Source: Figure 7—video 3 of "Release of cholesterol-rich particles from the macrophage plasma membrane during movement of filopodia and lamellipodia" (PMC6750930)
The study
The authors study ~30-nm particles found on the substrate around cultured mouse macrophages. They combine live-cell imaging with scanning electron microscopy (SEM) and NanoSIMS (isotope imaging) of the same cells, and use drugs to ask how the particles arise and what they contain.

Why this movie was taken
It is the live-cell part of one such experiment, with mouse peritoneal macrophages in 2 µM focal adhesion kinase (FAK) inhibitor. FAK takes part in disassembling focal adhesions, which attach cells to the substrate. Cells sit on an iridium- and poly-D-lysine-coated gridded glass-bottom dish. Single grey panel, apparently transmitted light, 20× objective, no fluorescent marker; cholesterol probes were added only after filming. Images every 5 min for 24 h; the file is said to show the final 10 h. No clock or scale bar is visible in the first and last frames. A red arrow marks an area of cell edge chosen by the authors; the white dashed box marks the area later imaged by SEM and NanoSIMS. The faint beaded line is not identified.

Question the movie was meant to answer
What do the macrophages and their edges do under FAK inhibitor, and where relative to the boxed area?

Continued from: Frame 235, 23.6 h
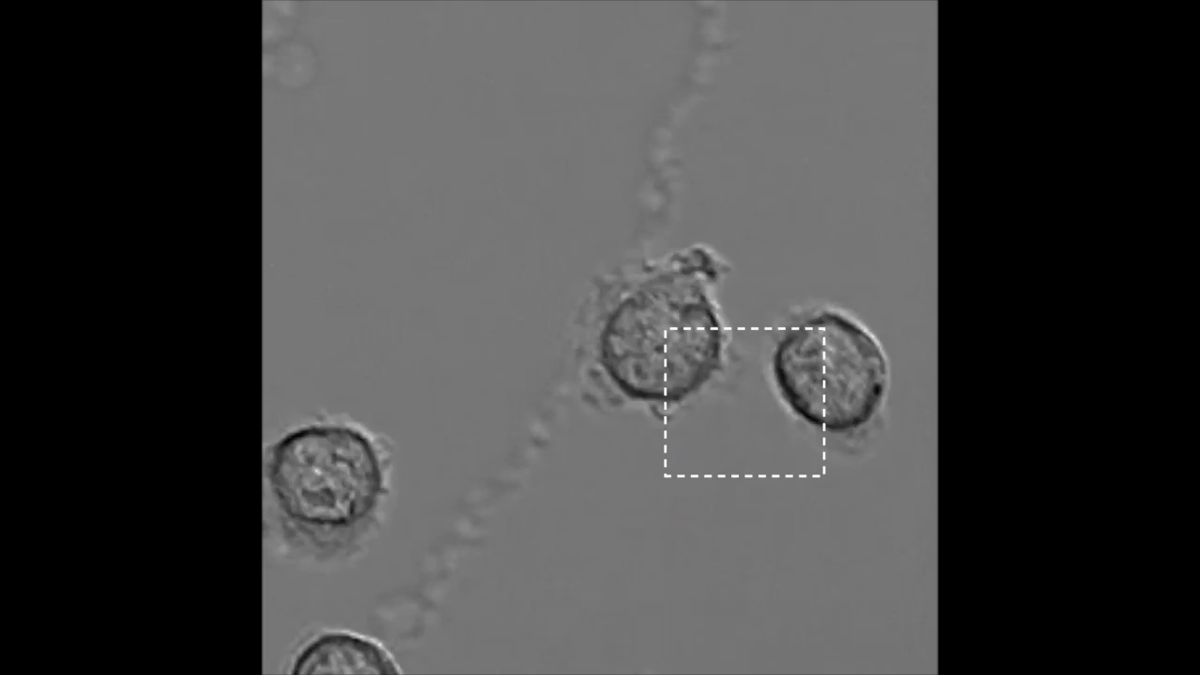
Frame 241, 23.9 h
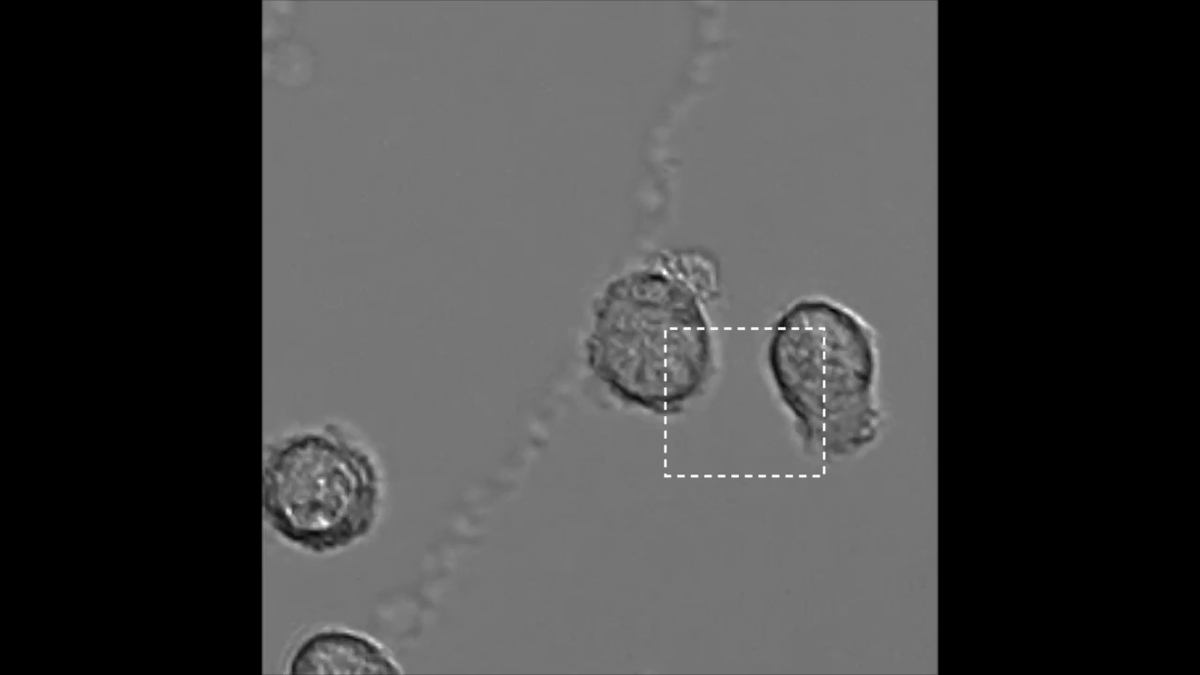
The macrophages are still rebuilding edges at the end of filming, so prolonged FAK inhibition has neither frozen protrusion nor prevented release. The rounder macrophage gives up its dense tuft and most of its ragged periphery by 23.8 h, becoming a compact disc with a few faint flaps outside its rim. By 23.9 h it broadens, pushes a pleated, probably actin-rich ruffle from the same flank, and refills part of the side facing away from its neighbour. The earlier tuft therefore behaves as a transient ruffle. On the arrowed side the small loop is gone and the rim edges slightly outward with a short fringe. A ringed inclusion near the new ruffle could be a macropinosome or a fold.

The neighbour repolarizes into a teardrop, its narrow end spreading a square, folded lamella along the box's margin; its dark spot persists at 23.8 h, then becomes indistinct. The marginal cell covers its thin sheet, then contracts into stacked folds. The ground between the central cells remains mostly uncovered, with any particles there unresolved.

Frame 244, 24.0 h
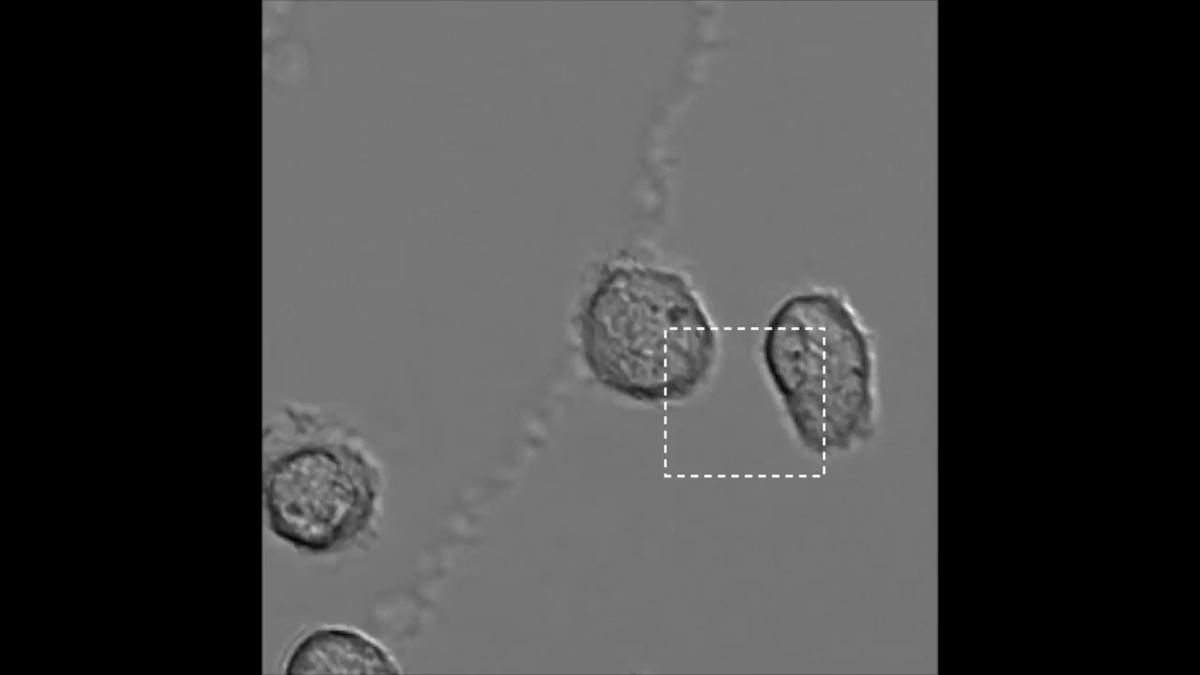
The macrophages end filming still remodelling, with both protrusion and release working after prolonged FAK inhibition. The rounder cell takes in its pleated ruffle within one interval and broadens slightly into that flank, leaving only spiky remnants, probably small ruffles or retraction fibres. Its arrowed rim withdraws a little and becomes smoother as the short fringe disappears, so that fringe was not durably anchored. The ringed inclusion is no longer recognizable, which modestly favours a fold, while the long-standing dark patch near the facing flank is distinct again, as expected of a lasting inclusion.

The neighbour's narrow end loses its square, folded lamella and becomes a tapered extension of the body, probably by inflow of cytoplasm together with partial retraction. A dark mark remains at its outer rim, so its earlier apparent loss was probably a change in contrast. The marginal cell keeps a compact body but spreads a ragged, spiky skirt again.

The boxed ground therefore finishes mostly bare between two cells that still overlap it; whether they left particles there awaits SEM.

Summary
Macrophages extend actin-driven sheets and ruffles, attach them through integrin adhesions, then contract and release them. FAK helps adhesions turn over; macrophages lacking it are reported to turn adhesions over poorly and to be unable to keep lamellipodia stable [PMC4886679]. Here protrusion and release both continued throughout, and the short-lived sheets fit the second effect. Net travel was small: the rounder central cell ended about an eighth of its width from its start, the neighbour about a third. The rounder cell cycled between spread and compact, its body area varying about 1.4-fold, with strong contractions near 14.7, 14.9, 16.7, 18.4, 18.7, 19.9, 21.1, 21.5 and 22.7 h, respreading after each. A strand at its arrowed corner lasted from about 14.2 to 16.0 h. Later structures there were brief: a sheet at 17.8 h was gone by 18.0 h, a film at 19.3 h had mostly cleared by 19.4 h, and a forked process at 20.2 h was lost by 20.3 h. Fine processes reached the neighbour at 15.6 and 17.5 h. The neighbour mostly ruffled at its narrow end, reversing briefly at 20.2 h. The cell at the margin alternated ruffled skirts with rounding. At 24.0 h the ground between the central cells was mostly bare. The file holds only 82 distinct images, one per 7 min on the stated clock but 6.8 h at the stated 5-min interval, so durations may be overstated by up to a third.

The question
The movie answers this partly. Edges advance and withdraw repeatedly under inhibitor, sometimes leaving a thin film or strands that usually clear within minutes to tens of minutes, with one strand lasting nearly two hours. The boxed area covers part of both central cells and the ground between them, including the arrowed corner with its early strand, the strands of 18.0 h, the forked process of 20.2 h and the films of 22.1–23.0 h; at 24.0 h the rim there is smooth. The movie cannot show adhesions or ~30-nm particles, nor whether withdrawal deposits them. It has no untreated cells. In the study's companion movies some vehicle-treated cells are long and bipolar while most inhibitor-treated ones stay compact, but shapes overlap and release rates were not compared, so whether FAK inhibitor slowed release remains open.

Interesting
1. The rounder cell revisits its arrowed corner, notably with strands at 14.2–16.0 and 20.2 h and films at 17.8, 20.9–21.5 and 22.1–23.0 h. Residual adhesions or deposited material might favour return, but chance is possible in a cell that barely travels. Confidence is low. Edge maps compared with random expectation, plus paxillin imaging, would test it.

2. The neighbour usually rebuilds lamella at the same narrow end (18.0, 21.9 and 23.9 h), despite a reversal at 20.2 h, while the rounder cell shifts fronts. This suggests a stable polarity axis in one cell. Confidence in the pattern is moderate, in the cause low. Tracking many cells with and without inhibitor, with Rac activity and centrosome reporters, would test it.

3. A dark spot stays with the neighbour through many shape changes from 15.5 h, with gaps in visibility. It may be a captured particle, which would suggest that particle binding persists under inhibitor; uptake is unproven. Confidence is low to moderate. Labelled beads with an outside-only quench would separate binding from engulfment.

